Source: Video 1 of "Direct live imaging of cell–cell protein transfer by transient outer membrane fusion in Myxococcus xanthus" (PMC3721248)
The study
The authors use live fluorescence microscopy of single cells of the gliding bacterium Myxococcus xanthus to study how outer-membrane material is shared between cells, a phenomenon previously examined only in bulk mixing assays.

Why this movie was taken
It is a single-cell assay. Two strains were mixed 1:1 and imaged on an agar pad. "Donor" cells express OM-sfGFP, a bright green fluorescent protein targeted to the outer membrane; its expression is driven by the strong pilA promoter, so donors keep making it. "Recipient" cells express IM-mCherry, a red fluorescent protein targeted to the inner membrane, and do not make sfGFP. The left panel is the green channel and the right panel the red channel, apparently of the same field, so a cell's position can be compared between panels. Cells can move. Pictures were taken every 30 s (37 frames, so about 18 min if every picture is included). No clock or scale bar is visible in the frames supplied.

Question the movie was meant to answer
Does the green or red signal of individual cells of either strain change over time, and if so in which cells, when, and where along the cell?

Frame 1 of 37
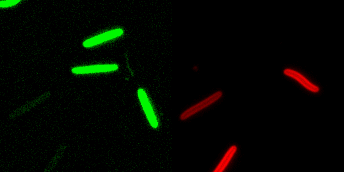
Myxococcus xanthus is a gliding, Gram-negative rod with two membranes, and touching cells can share outer-membrane lipoproteins and lipids. Other work shows that this exchange needs the cell-surface proteins TraA and TraB and leaves inner-membrane proteins behind, probably because only the outer membranes fuse briefly. Because recipients cannot make sfGFP, any sfGFP they gain must come from a donor, while IM-mCherry identifies them and tests whether the inner membrane stays private. Transfer through fused membranes should let sfGFP spread along the recipient by lateral diffusion.

Donors already carry abundant OM-sfGFP and show no detectable mCherry; their signal is saturated, so a modest loss would be hidden. Three recipients are present, with mCherry concentrated along their edges as expected for a membrane protein. Two of them, lying apart from donors, show a faint sfGFP-channel signal, which could be autofluorescence or protein acquired earlier. The curved recipient has strong mCherry but no clear whole-cell sfGFP signal, which argues against mCherry bleed-through. Comparing panels, its two ends lie close to the ends of two donors, so it is well placed for contact, though touching is not proven. The faint thread beside it may be outer-membrane material left on the agar.

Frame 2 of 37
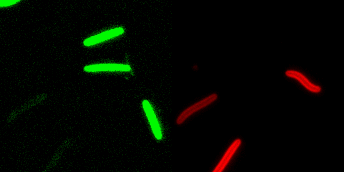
The donor nearest the curved recipient glides forward about a quarter of its length. Its leading end now lies alongside the recipient's near pole, so an end-near-end arrangement becomes a short side-by-side overlap. If the pictures are 30 s apart, that speed fits normal *Myxococcus* gliding. The recipient bends further into an S, perhaps pushed or propelling itself. Meanwhile the donor at its other pole glides away, opening a clear gap.

Overlap does not show that the outer membranes have fused. The recipient gains no sfGFP along its exposed length, though donor glare would hide a weak signal at the contact. No mCherry appears in donors either.

The donor crosses the faint thread, which stays in place, supporting material deposited on the agar rather than a tether to a moving cell. In the other two recipients, the faint signal travels with each cell, so it belongs to them, but its source remains unresolved.

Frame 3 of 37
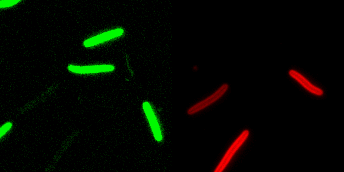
The donor that overlapped the curved recipient now backs away by about a third of its length, reversing its travel and ending the overlap. In *Myxococcus*, reversals come from swapping the leading and lagging poles, so contacts can be brief. The recipient relaxes from an S toward a straight rod, which suggests the donor's contact helped bend it, though its own propulsion could also contribute.

With the donor's glare gone, the recipient's near pole is exposed and shows no sfGFP along its outline. This brief overlap therefore moved no detectable OM-sfGFP: contact or fusion may not have occurred, or too little protein crossed. The thread, with a small spot near the recipient, stays put as the cells move, so it is not evidence of uptake.

The two faint recipients glide on, carrying their signal. A new donor enters behind one, its tip near where that recipient's rear pole had been, possibly following its slime trail. A gap still separates them.

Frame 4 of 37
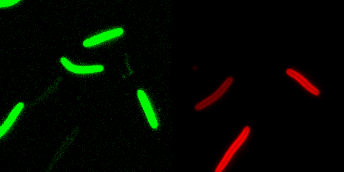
Reversal and unequal gliding speeds now bring two donors up to recipients. The donor that had left the strongly mCherry-positive recipient has reversed, and its leading pole now lies against the recipient's far pole, so contact is likely. The fast donor trailing the fainter recipient advances more than twice as far as that cell and nearly closes the gap to its rear pole. The first donor keeps backing away, its new leading end bending.

Proximity has not yet produced transfer: neither recipient gains sfGFP along its outline. TraA/B-dependent fusion may not have begun, or too little protein has crossed.

The thread needs a correction. Its lower end and the small spot shift with the strongly mCherry-positive recipient, while its upper part stays put. The material is therefore flexible and not entirely fixed to the agar; the spot may adhere to that recipient, probably as donor membrane stuck to its surface. A spot that stays local, without spreading around the envelope, is not evidence of merged outer membranes.

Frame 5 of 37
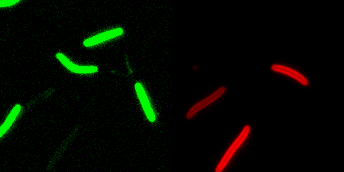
The fainter recipient has reversed and now backs toward the donor that was following it, sliding about a quarter of its length so that its former rear pole lies beside that donor's tip. The donor withdraws only slightly, so the recipient's own motion creates this short side-by-side overlap, the geometry in which paired outer membranes could meet. Its exposed body shows no clear rise in sfGFP.

The strongly mCherry-positive recipient glides on, bending as it goes. Its rear pole is still close to the donor advancing behind it, while its front pole nearly catches the first donor. It still lacks a whole-cell sfGFP outline, so neither pairing has produced detectable transfer.

The small spot again moves with this recipient along its edge, but the thread's lower bend stays put, refining the earlier reading: the spot is drawn away from the thread. Probably it is donor membrane stuck to the surface, perhaps stretching a thin strand. Its failure to spread argues against fusion.

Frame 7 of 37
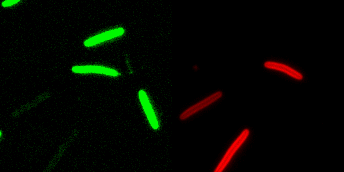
The first donor now reverses and comes back to meet the strongly mCherry-positive recipient, which keeps gliding forward. They pass each other in opposite directions, so a pole-to-pole arrangement becomes a side-by-side overlap along roughly two-thirds of the recipient, the longest pairing so far and a favourable geometry for TraA/B-dependent outer-membrane fusion. The donor that had been following at the recipient's rear backs off as the recipient moves on, opening a gap at that pole. No sfGFP outline appears along the recipient's exposed end, so detectable protein has not spread there; donor glare hides the overlapped part. The donor also gains no detectable mCherry.

The fainter recipient briefly bends as it follows the departing donor, then straightens as they separate. Its whole body is now exposed and its weak sfGFP-channel signal shows no clear increase, so that overlap produced no convincing transfer.

The small spot first follows the recipient forward, but then a nub at the donor's leading tip lies near it, having moved against the recipient's travel. If this is the same material, it was only loosely held and the donor probably swept it along, weakening my earlier view that it was stuck to the recipient.

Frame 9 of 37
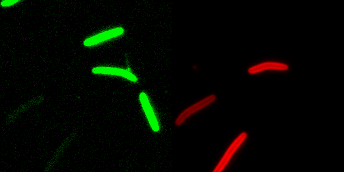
The strongly mCherry-positive recipient and the donor beside it keep sliding past each other in opposite directions, first slowly, then faster. Their overlap grows to nearly the recipient's whole length, then shrinks to about three-fifths as the recipient's leading pole emerges beyond the donor's rear. A junction between their outer membranes would have to form and break while the surfaces shear past each other, or be left behind.

The emerged pole, which had been hidden by donor glare, shows no sfGFP, not even the faint level in the other two recipients. The longest contact so far has therefore produced no detectable spread to that pole; slow or very small transfer remains possible. No mCherry appears in the donor.

The donor passes the thread, whose upper part stays put. A bright patch remains at the thread's foot, beyond the recipient's rear pole, while the nub is no longer distinct at the donor's tip. This probably means the loose material has been left there rather than taken up.

The fainter recipient pauses, then glides away, its signal unchanged, after its former donor partner leaves the field.

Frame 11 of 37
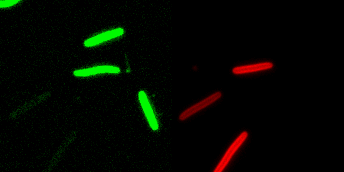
The donor beside the strongly mCherry-positive recipient has now reversed, so the pair stops sliding in opposite directions and travels the same way. The recipient first runs ahead, flexing into a shallow S, and the overlap falls to about a third of its length. It then slows and straightens while the donor surges after it, restoring overlap along roughly two-thirds. The donor is probably following the recipient's slime trail, although side-by-side adhesion could also align them. Parallel travel shears the surfaces less and could give TraA/B-dependent junctions longer to form.

When the recipient ran ahead, most of its body was clear of donor glare and still showed no sfGFP outline. After about two minutes of repeated side-by-side pairing, no detectable protein has spread along it, and the donor shows no mCherry.

The thread and its bright foot remain behind as the donor leaves, confirming that this material was not taken up. The fainter recipient reverses and creeps back with its weak signal unchanged.

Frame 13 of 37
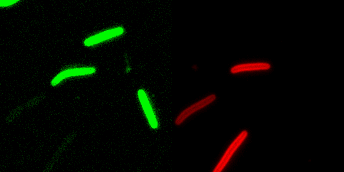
The strongly mCherry-positive recipient begins to show sfGFP just as the donor overtakes it. The donor slides about half its length in a minute while the recipient barely advances, so they overlap along essentially the recipient's whole length even as the donor's leading pole passes the recipient's. Matched travel, which I thought might help junctions form, is therefore brief: the surfaces slide past each other. Other work proposes that such sliding tugs on TraA/B-joined outer membranes and primes them to fuse (PMC12045341). Once ahead, the donor's leading end curves away, and the recipient bends slightly the same way, probably through mechanical coupling along their sides.

A weak sfGFP haze now lies along the front half of the recipient, beside the donor's bend. It is about twice as bright as the halo at the same distance from unpaired donors, and it was absent one picture earlier in the same pairing, so glare explains it poorly and early transfer is likely. The rear pole shows little or none. The donor gains no mCherry.

The fainter recipient glides slowly away, curving at its leading end, with its sfGFP-channel signal unchanged. The overtaking donor is closing on it, but a gap remains.

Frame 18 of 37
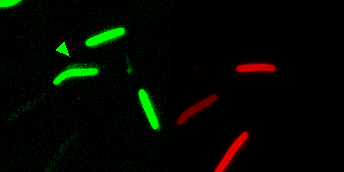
The strongly mCherry-positive recipient is now acquiring OM-sfGFP. Its donor first surges ahead, uncovering about half of the recipient, and a faint sfGFP signal lies along that half, roughly three to four times the background that the same cell's exposed body showed earlier. It is weaker there than beside the donor, so the protein has spread beyond the overlap but not yet evenly. The donor then reverses and slides back alongside. Over the last three pictures relative sliding is small, and sfGFP strengthens along the recipient's exposed side, where the authors' arrowhead points, well above the halo around unpaired donors.

TraA/B-dependent fusion would let the protein enter at the contact and diffuse through the outer membrane, giving this extended, graded signal rather than a fixed spot. The donor becomes slightly mottled as parts of it drop below saturation. It was dimmer than the unpaired donors from the start, and their glow also fades, so bleaching could explain this as well as loss to the recipient. It still shows no mCherry, so the inner membranes apparently remain separate.

During its surge, the donor's tip reached the fainter recipient's near pole. The reversal ended that brief meeting, and that recipient's sfGFP-channel signal did not change.

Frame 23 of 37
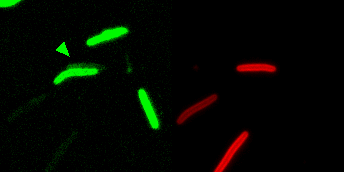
The strongly mCherry-positive recipient continues to gain OM-sfGFP from its partner, now with stronger evidence. The donor slides off part of it, pauses for about a minute, then slides most of the way back. While uncovered, the recipient's pole beyond the donor's tip carries an sfGFP signal that follows its mCherry outline and roughly doubles over these two minutes. That signal lies outside the overlap, so donor glare explains it poorly; the same cell's exposed body had lacked it earlier. Along the recipient's side, the sfGFP strengthens too, consistent with protein entering through fused outer membranes and diffusing along the envelope. The rise continues while the pair hardly slides, so movement is not needed to sustain transfer once it has begun.

The donor grows more mottled. Unpaired donors stay saturated, but the halo around them also weakens, so this is not clear evidence of loss to the recipient. The donor's end projecting past the recipient still shows no mCherry, so no inner-membrane exchange is detectable.

The donor's other tip briefly returns to the fainter recipient's near pole without a clear sfGFP rise. Nearby, an unpaired donor abruptly bulges along one side within one picture interval. Its length and outline area hardly change, so one cell changing shape is likelier than two overlapping cells shifting apart.

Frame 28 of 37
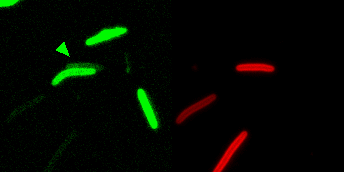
The paired cells have almost stopped sliding, and OM-sfGFP keeps building up in the strongly mCherry-positive recipient. Over about two and a half minutes its exposed side brightens gradually, and its pole beyond the donor's tip remains labelled. That pole is still dimmer than the side, where donor glare may add signal. A protein free in a membrane should diffuse along a cell this short within seconds to tens of seconds, so the slow rise suggests that passage through the fused outer-membrane junction is probably limiting.

The donor grows more mottled, especially along its middle, as expected if it drops below saturation and its envelope begins to show. Unpaired donors stay saturated, but their saturation could hide some bleaching. The donor's projecting end still lacks mCherry.

Unpaired cells also barely glide, so fusion need not explain the pair's stillness. The two other recipients show no sfGFP gain, making a field-wide rise unlikely.

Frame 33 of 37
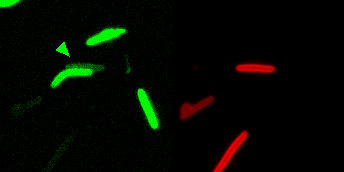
The pair stays nearly motionless, and the OM-sfGFP gain in the strongly mCherry-positive recipient slows and levels off. Its exposed pole rises only a little further in the first minute, then holds steady, about as bright as the neighbouring exposed side, so donor glare can no longer account for most of the signal. A near-even, pole-to-pole label is what lateral diffusion through the recipient's outer membrane would produce. The recipient is still well below the donor, so levelling off probably means that the junction has closed or carries little, although bleaching balancing a slow influx is possible. The donor remains mottled, and its projecting end lacks mCherry, so the inner-membrane protein still shows no detectable exchange.

The fainter recipient, after holding still, abruptly deforms within one picture interval: a rounded knob swells from its side near the far pole while its near pole barely moves. The rod's outline continues past the knob, and the knob's mCherry is no brighter than the body's, as a folded, doubled cell should be. The envelope has therefore probably bulged through a weak point in the cell wall. Its mCherry and weak sfGFP-channel signal both take this shape, and its sfGFP-channel signal shows no clear gain.

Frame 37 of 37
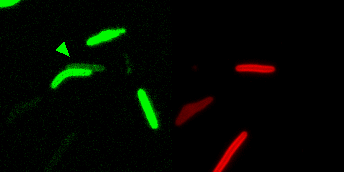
The fainter recipient is losing its rod shape. Within one picture interval its rounded knob merges into the body, leaving a broad wedge that then barely changes. Its edge-enriched mCherry becomes dimmer and more even, but the total stays within a few per cent as the outline widens, so the inner-membrane protein is spread out rather than lost. This fits a cell swelling or flattening after its wall gives way, with its membrane still largely intact. The unpaired donor that had bulged now narrows to a thin tail at one end, so it too is probably a damaged cell. Imaging stress is a possible cause, and could also explain why gliding stopped.

The pair stays intact and still. The recipient keeps its pole-to-pole OM-sfGFP with no clear further gain and still well below the donor, so the two outer membranes have not visibly equalised. The donor remains mottled, and its projecting end shows no mCherry.

Overall, only the recipient in prolonged contact gained clear sfGFP, beginning about a third of the way through the movie, supporting outer-membrane exchange without detectable inner-membrane transfer.

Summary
Touching *Myxococcus* cells can share outer-membrane proteins; other work shows this needs TraA/B in both partners and probably involves brief outer-membrane fusion (PMC3325183). At 30 s per picture, early contacts during gliding and reversal (0–2 min) produced no detectable transfer. From about 2.5 min, one donor reversed and slid repeatedly along the strongly mCherry-positive recipient. At 5 min that recipient's exposed body was still at background. A haze brighter than donor glare appeared along its front half at 6 min, and by 6.5–7 min a weaker signal had reached its uncovered rear half. From 9 to 11 min the pole beyond the donor's tip roughly doubled in brightness, although sliding had nearly stopped. The label became almost even from pole to pole and levelled off by about 15 min, still below the donor. Spread over the whole cell fits lateral diffusion after entry at the contact. The donor became mottled but showed no detectable mCherry, so the inner membranes apparently stayed separate. Recipients without prolonged contact gained no clear sfGFP.

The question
Partly answered. One recipient clearly gained OM-sfGFP during prolonged side-by-side contact: absent in frame 11, first seen beside the donor in frame 13, present beyond the donor's tip in frames 14–15, and nearly pole-to-pole and steady from about frame 30. The other two recipients showed no clear gain. The partner donor's mottling means it fell below saturation, but it was dimmer than the others from the start and the halos of unpaired donors faded too, so loss to the recipient cannot be separated from bleaching. No donor gained detectable mCherry. The recipient's mCherry showed no obvious loss; the fainter recipient's became dimmer only because it spread over a larger outline, with its total nearly unchanged. Donor glare obscures the exact entry site. With one transferring pair and no *traA/B* mutant, the movie shows contact-associated transfer but does not establish fusion or its mechanism.

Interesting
1. Transfer lags contact, fills slowly, then stops short of equality. About 3.5 min of pairing preceded the first signal, which then rose for about 9 min. An outer-membrane lipoprotein with the measured diffusion coefficient of 0.19 µm²/s (PMC12045341) would spread along such a cell within tens of seconds. In the study's second movie, a recipient roughly doubled its sfGFP within about 1.5 min of meeting a donor and kept it after separating, so the pace varies. A narrow junction may limit flow here; sliding may help fusion start but is not needed to sustain it. Moderately sure of the slow rise and plateau, unsure of their cause. Test: bleach the recipient's label and time its recovery, before and after the plateau, comparing motile and non-motile pairs with *traA/B* mutants.

2. Two cells lose their rod shape. An unpaired donor bulged at frame 23 and later narrowed to a tail; the fainter recipient grew a side knob at frame 33 and became a wedge by frame 34. Wall damage, perhaps from light, is plausible. The shape changes are clear, their cause uncertain. Test: vary light dose and add phase contrast and a viability dye.

3. sfGFP-bearing material lies outside cells. A flexible thread persisted while its loose foot shifted as cells passed. It may be shed outer-membrane tubes or vesicles; identity is uncertain. The recipient near it stayed unlabelled early on. Test: lipid dye, electron microscopy, and recipients exposed to purified material alone.

